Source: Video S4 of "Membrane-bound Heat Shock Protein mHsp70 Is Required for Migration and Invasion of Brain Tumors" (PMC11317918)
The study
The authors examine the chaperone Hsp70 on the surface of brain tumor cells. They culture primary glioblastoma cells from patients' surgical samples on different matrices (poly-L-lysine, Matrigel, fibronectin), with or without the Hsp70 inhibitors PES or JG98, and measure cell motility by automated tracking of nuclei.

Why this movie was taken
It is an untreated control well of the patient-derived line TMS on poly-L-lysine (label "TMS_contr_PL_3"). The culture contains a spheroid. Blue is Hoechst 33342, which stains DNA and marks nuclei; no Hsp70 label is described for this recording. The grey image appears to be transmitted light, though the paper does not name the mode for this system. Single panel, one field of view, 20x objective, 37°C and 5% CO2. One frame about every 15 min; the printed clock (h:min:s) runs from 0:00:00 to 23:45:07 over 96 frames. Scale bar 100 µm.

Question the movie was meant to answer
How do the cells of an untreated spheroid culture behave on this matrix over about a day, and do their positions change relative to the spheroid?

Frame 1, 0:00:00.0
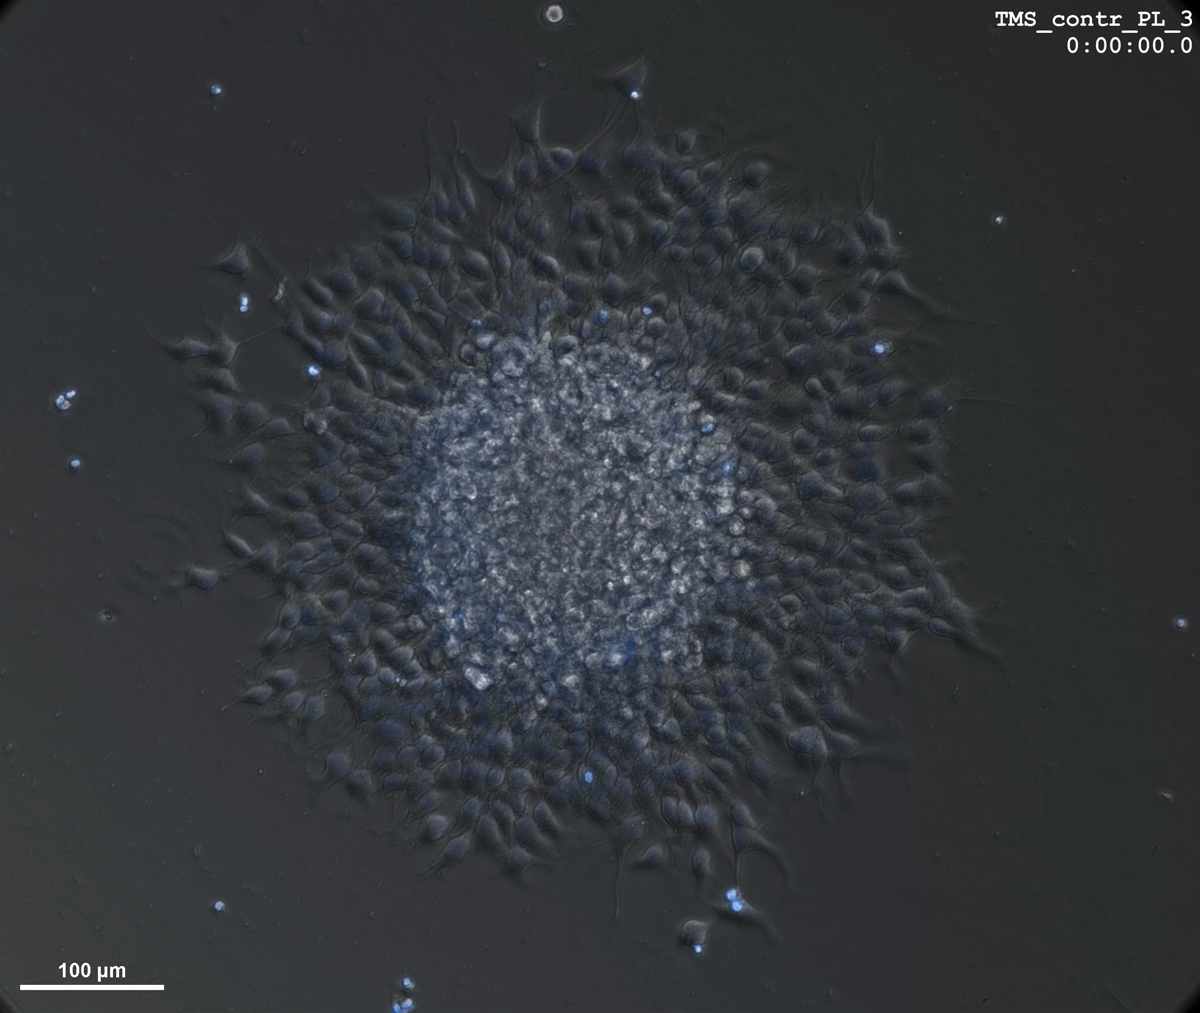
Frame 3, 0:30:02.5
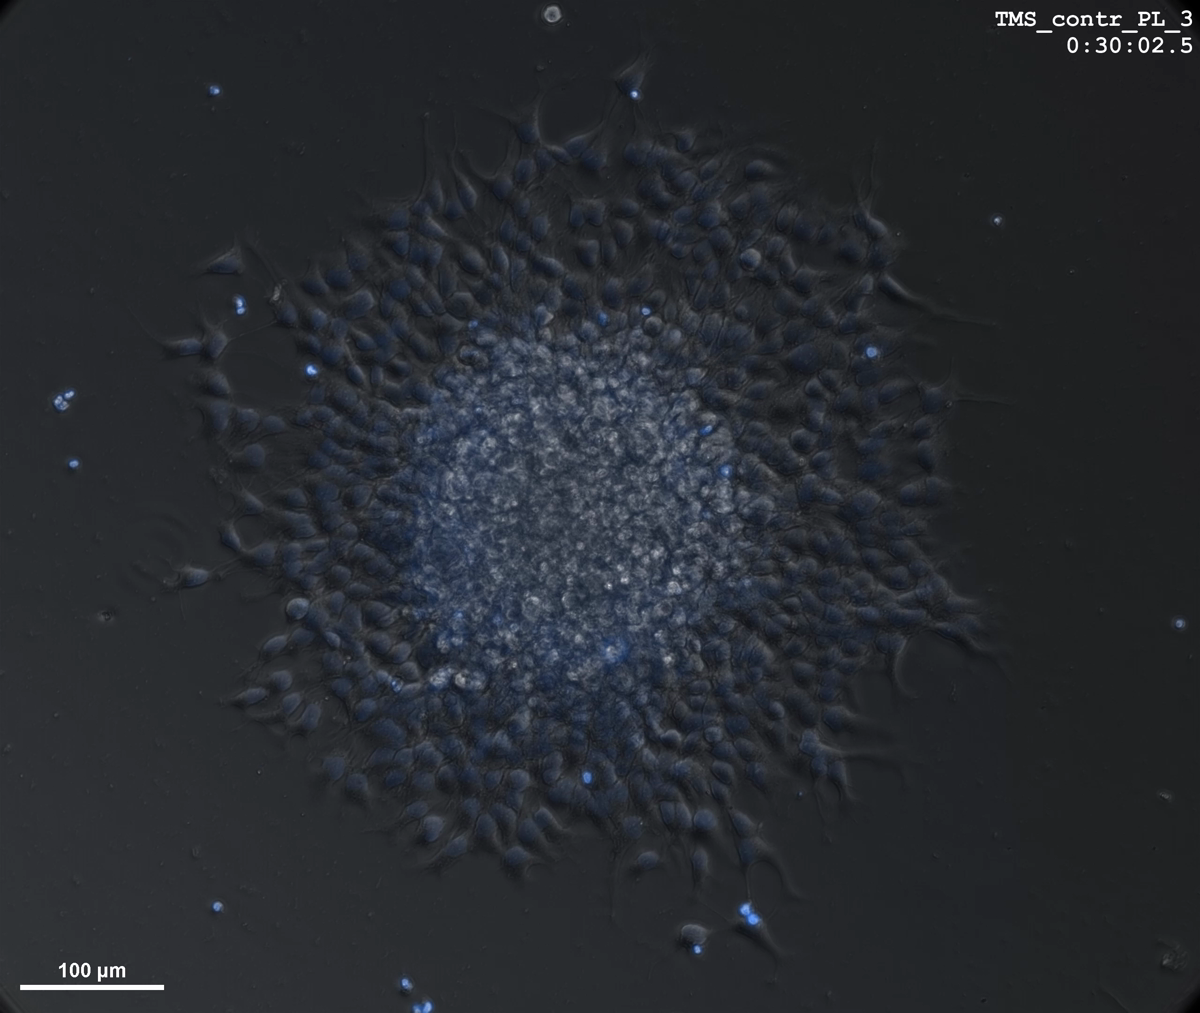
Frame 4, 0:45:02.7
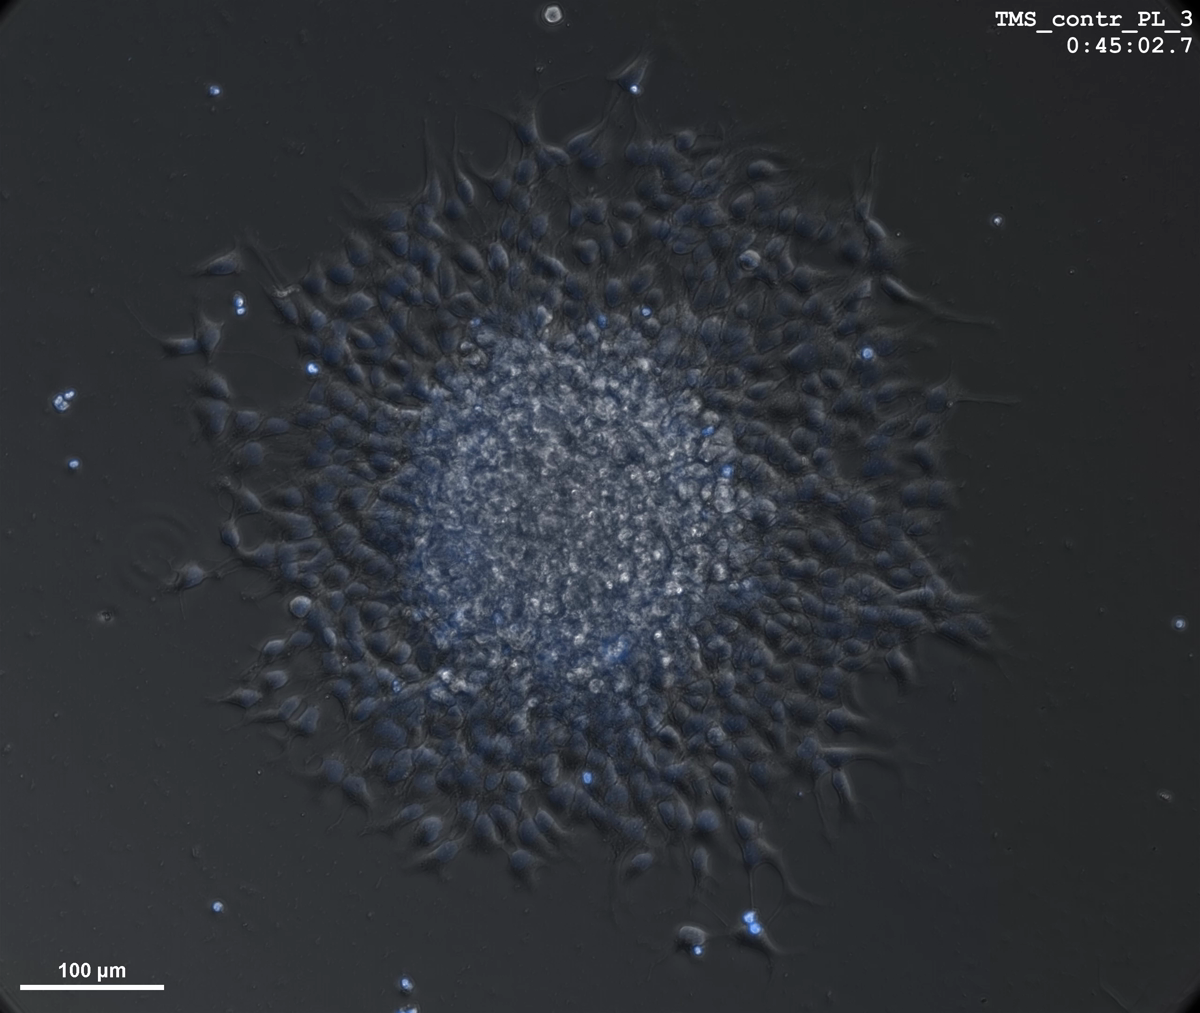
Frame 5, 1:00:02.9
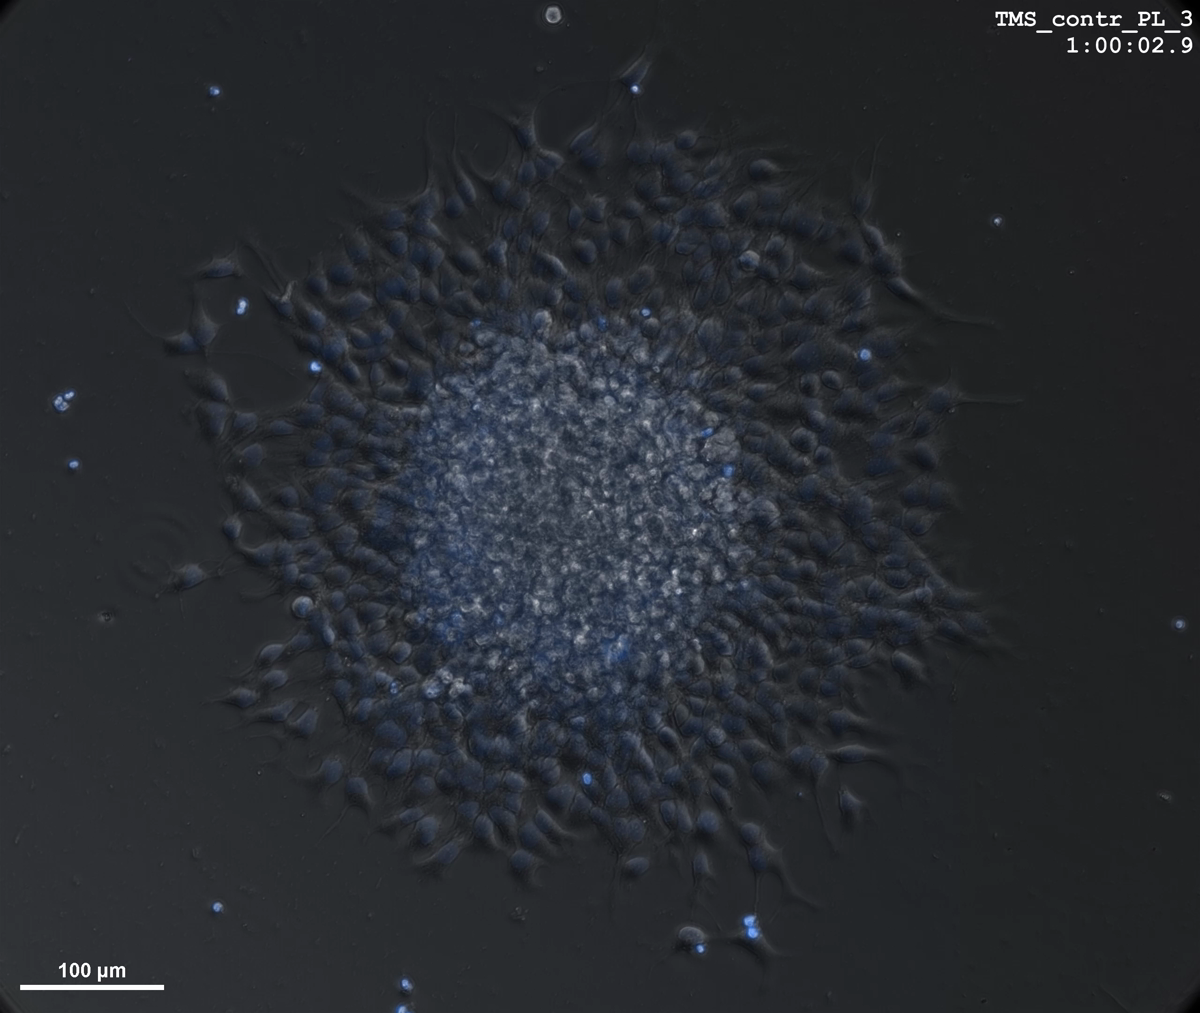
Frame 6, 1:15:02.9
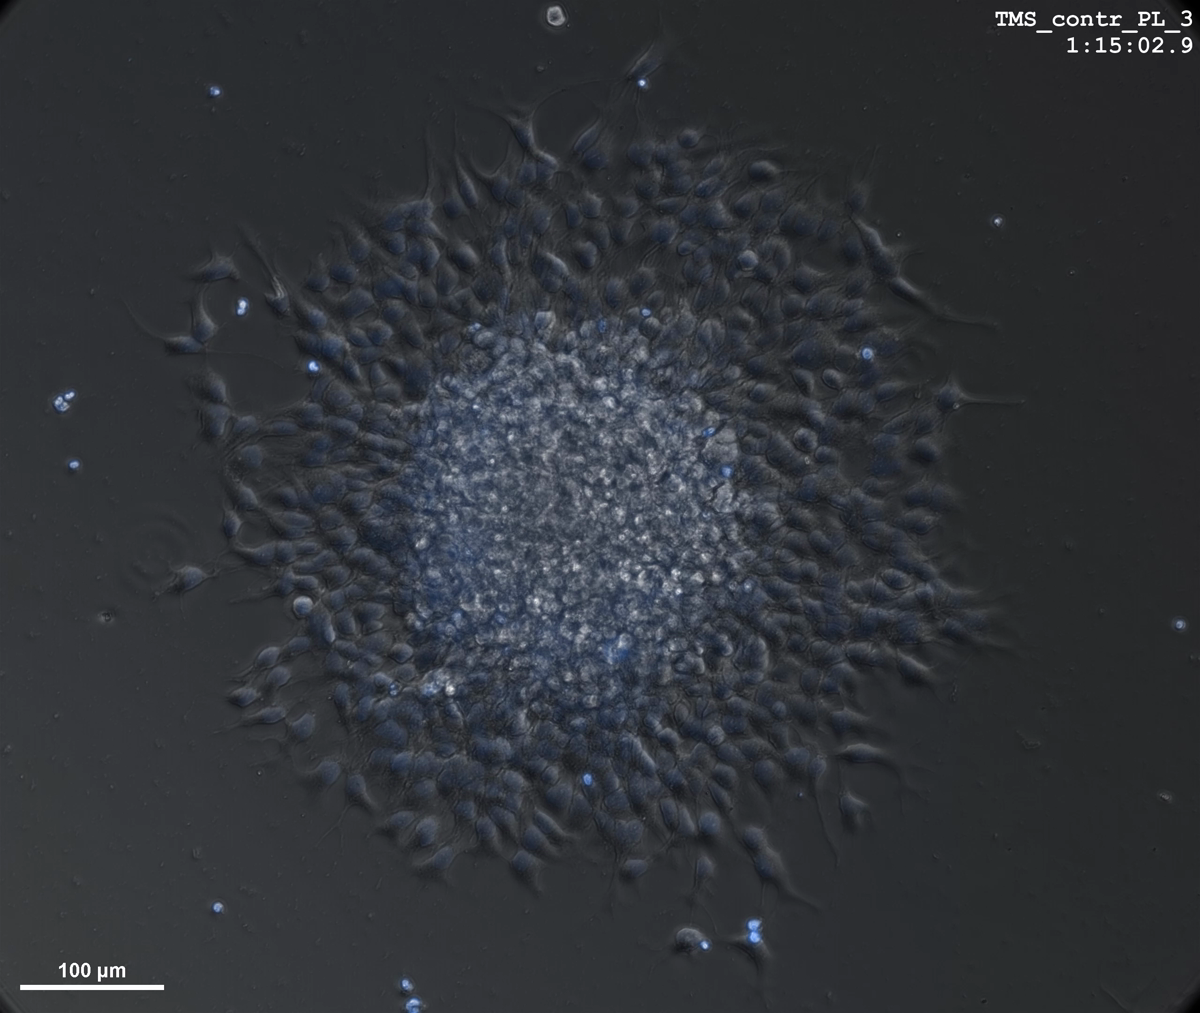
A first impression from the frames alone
Nuclei outside the core nearly double while the core barely changes extent and few divisions are resolved. The notes count about 255 nuclei outside the core at the start and 485 at the end, with just over 20 resolved ring divisions. The core's projected extent stays within about 10%. Missed divisions, core cells flattening outward from a thinning stack, or Hoechst making faint nuclei countable later could each close the deficit. The core may therefore feed the ring by losing height, or by replacing departing cells, without shrinking in projection. Rising Hoechst signal could inflate the late count, so the deficit is an upper estimate.

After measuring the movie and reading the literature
Tumor spheroid's halo grows beyond its visible divisions
In one spheroid colony followed for a day, the cells counted around the core rose 1.7- to 1.9-fold while the core's outline changed by about 3% in radius; the divisions seen in the halo cover only a minority of the rise, and where the other cells came from was not seen directly.

A glioblastoma spheroid on poly-L-lysine sits in a halo of spread cells. The first reader said the halo nearly doubles while the core keeps its outline and few divisions are seen, so the core may feed the halo unseen. The first part holds for this one colony. The second cannot be decided here: core height was not measurable, no cell was followed out of the core's interior, and the direct count at the core edge is small.

The growth is real. Hoechst spots more than 134 um from the centre go from 331 to 583. About a fifth are missed at both ends, by my eye. Nuclear signal doubles, the obvious artefact, but halving the last frame's blue costs only 2-14% of spots, and a coarser transmitted-light count rises from about 247 to 477. Early drift is about 2 px and no frames repeat. The core's half-brightness radius goes from 119.7 to 116.2 um; a cruder threshold gives an 11% smaller area.

Divisions were undercounted. I see 28-30 in galleries, about 11-12% of the 252 added spots. From 2-8 rounded cells per snapshot I estimate 50-60, or 20-24%. Division alone would need 16-20 rounded cells in every frame. This is an estimate, not lineage tracking.

Where do the others come from? Cells move outward, faster with distance. Beyond about 230 um, 232-233 of a gain of 272-274 are tracked crossings, so the outer halo is fed from inside. But only 38 of about 264 are tracked across the 134 um circle, and none at 113 um. The remaining new nuclei appear untracked, largely in the belt beside the core, where cells overlap. Belt Hoechst at the start is about twice that expected from the resolved nuclei, which fits stacked cells but includes blur from the core. Against a draining reservoir, Hoechst in both core and belt rises rather than falls; dye penetration confounds the core.

The best reading, at about 55%, is ordinary outgrowth: crowded cells at the core edge and skirt spread out and become countable, with divisions helping. The comparable movie, S5, shows only 94 to 106-122 spots, so the near-doubling repeats in 0 of 1.

The paper already titles the movie 'Migration of cells out of spheroids' and plots speed and straightness. Patient glioblastoma spheroids are known to shed migrating cells within a day. What is left as new is one colony's rough budget. A z-stack with sparse nuclear labelling would settle the rest.

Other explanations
Overlapping, not exclusive; probabilities are for being the main source.
1) Core proper exports most of the added cells, by losing height or by replacing them through core division (about 15-20%). For: small change of outline, outward flow. Against: 38 of about 264 tracked at the core edge, core Hoechst not falling. Tracking is poorest there, so not excluded.
2) Ring division supplies most of the gain (about 20%). For: the galleries are incomplete. Against: needs about 250 divisions, 4-5 times my estimate; at 6-8 frames of rounding 16-20 rounded cells should be visible per frame, and 2-8 are seen. A mitosis that does not round brightly would be missed.
3) Brighter Hoechst makes faint nuclei countable (about 5% as main cause; may add up to about 15% of the end count). For: signal doubles. Against: halving it removes 2-14%, and the Hoechst-free count rises too.
4) Drift, splice or focus: rejected. Usable early debris windows shift about 2 px (some late windows failed to register), minimum frame difference 4.4, focus metric 97-124.

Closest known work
Nearest: PMC5069331 (opened by passages): patient-derived GBM spheroids on Geltrex show pronounced migration at 24-72 h, time-lapsed for 5 days; the spheroid can be removed leaving migrated cells. Same kind of system; it reports distance and speed, and I saw no count, division or core balance in the passages returned.
PMC11285874 (opened by passages): cells protrude from an aggregate and expand a monolayer; its introduction says the monolayer expands until the aggregate is depleted. Differs: confined non-glioma aggregates, PIV and traction.
PMC5691206 (opened by passages): monolayer expanding around an aggregate; about particle uptake.
PMC5352785, PMC4506363 (not opened; search hits): glioma spheroid migration assays.
Left as new: only a rough cell budget for one colony.

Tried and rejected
Texture-based core area: unstable with focus and illumination. DoG rounded-cell detector: 1,246 candidates, too unspecific; replaced by a template, which is itself incomplete. The second-half gallery used a stricter filter than the first, so late divisions are under-sampled. Dimming control with strong JPEG compression: false spots. Whole-ring Hoechst in nuclear equivalents: 73 in frame 1 to 1,039 in frame 96, dominated by background offset, not used; the belt and core equivalents share that method and are weak evidence. Core Hoechst as a thinning test: confounded by dye penetration. S5 as a clean replicate: overlays and cropping.

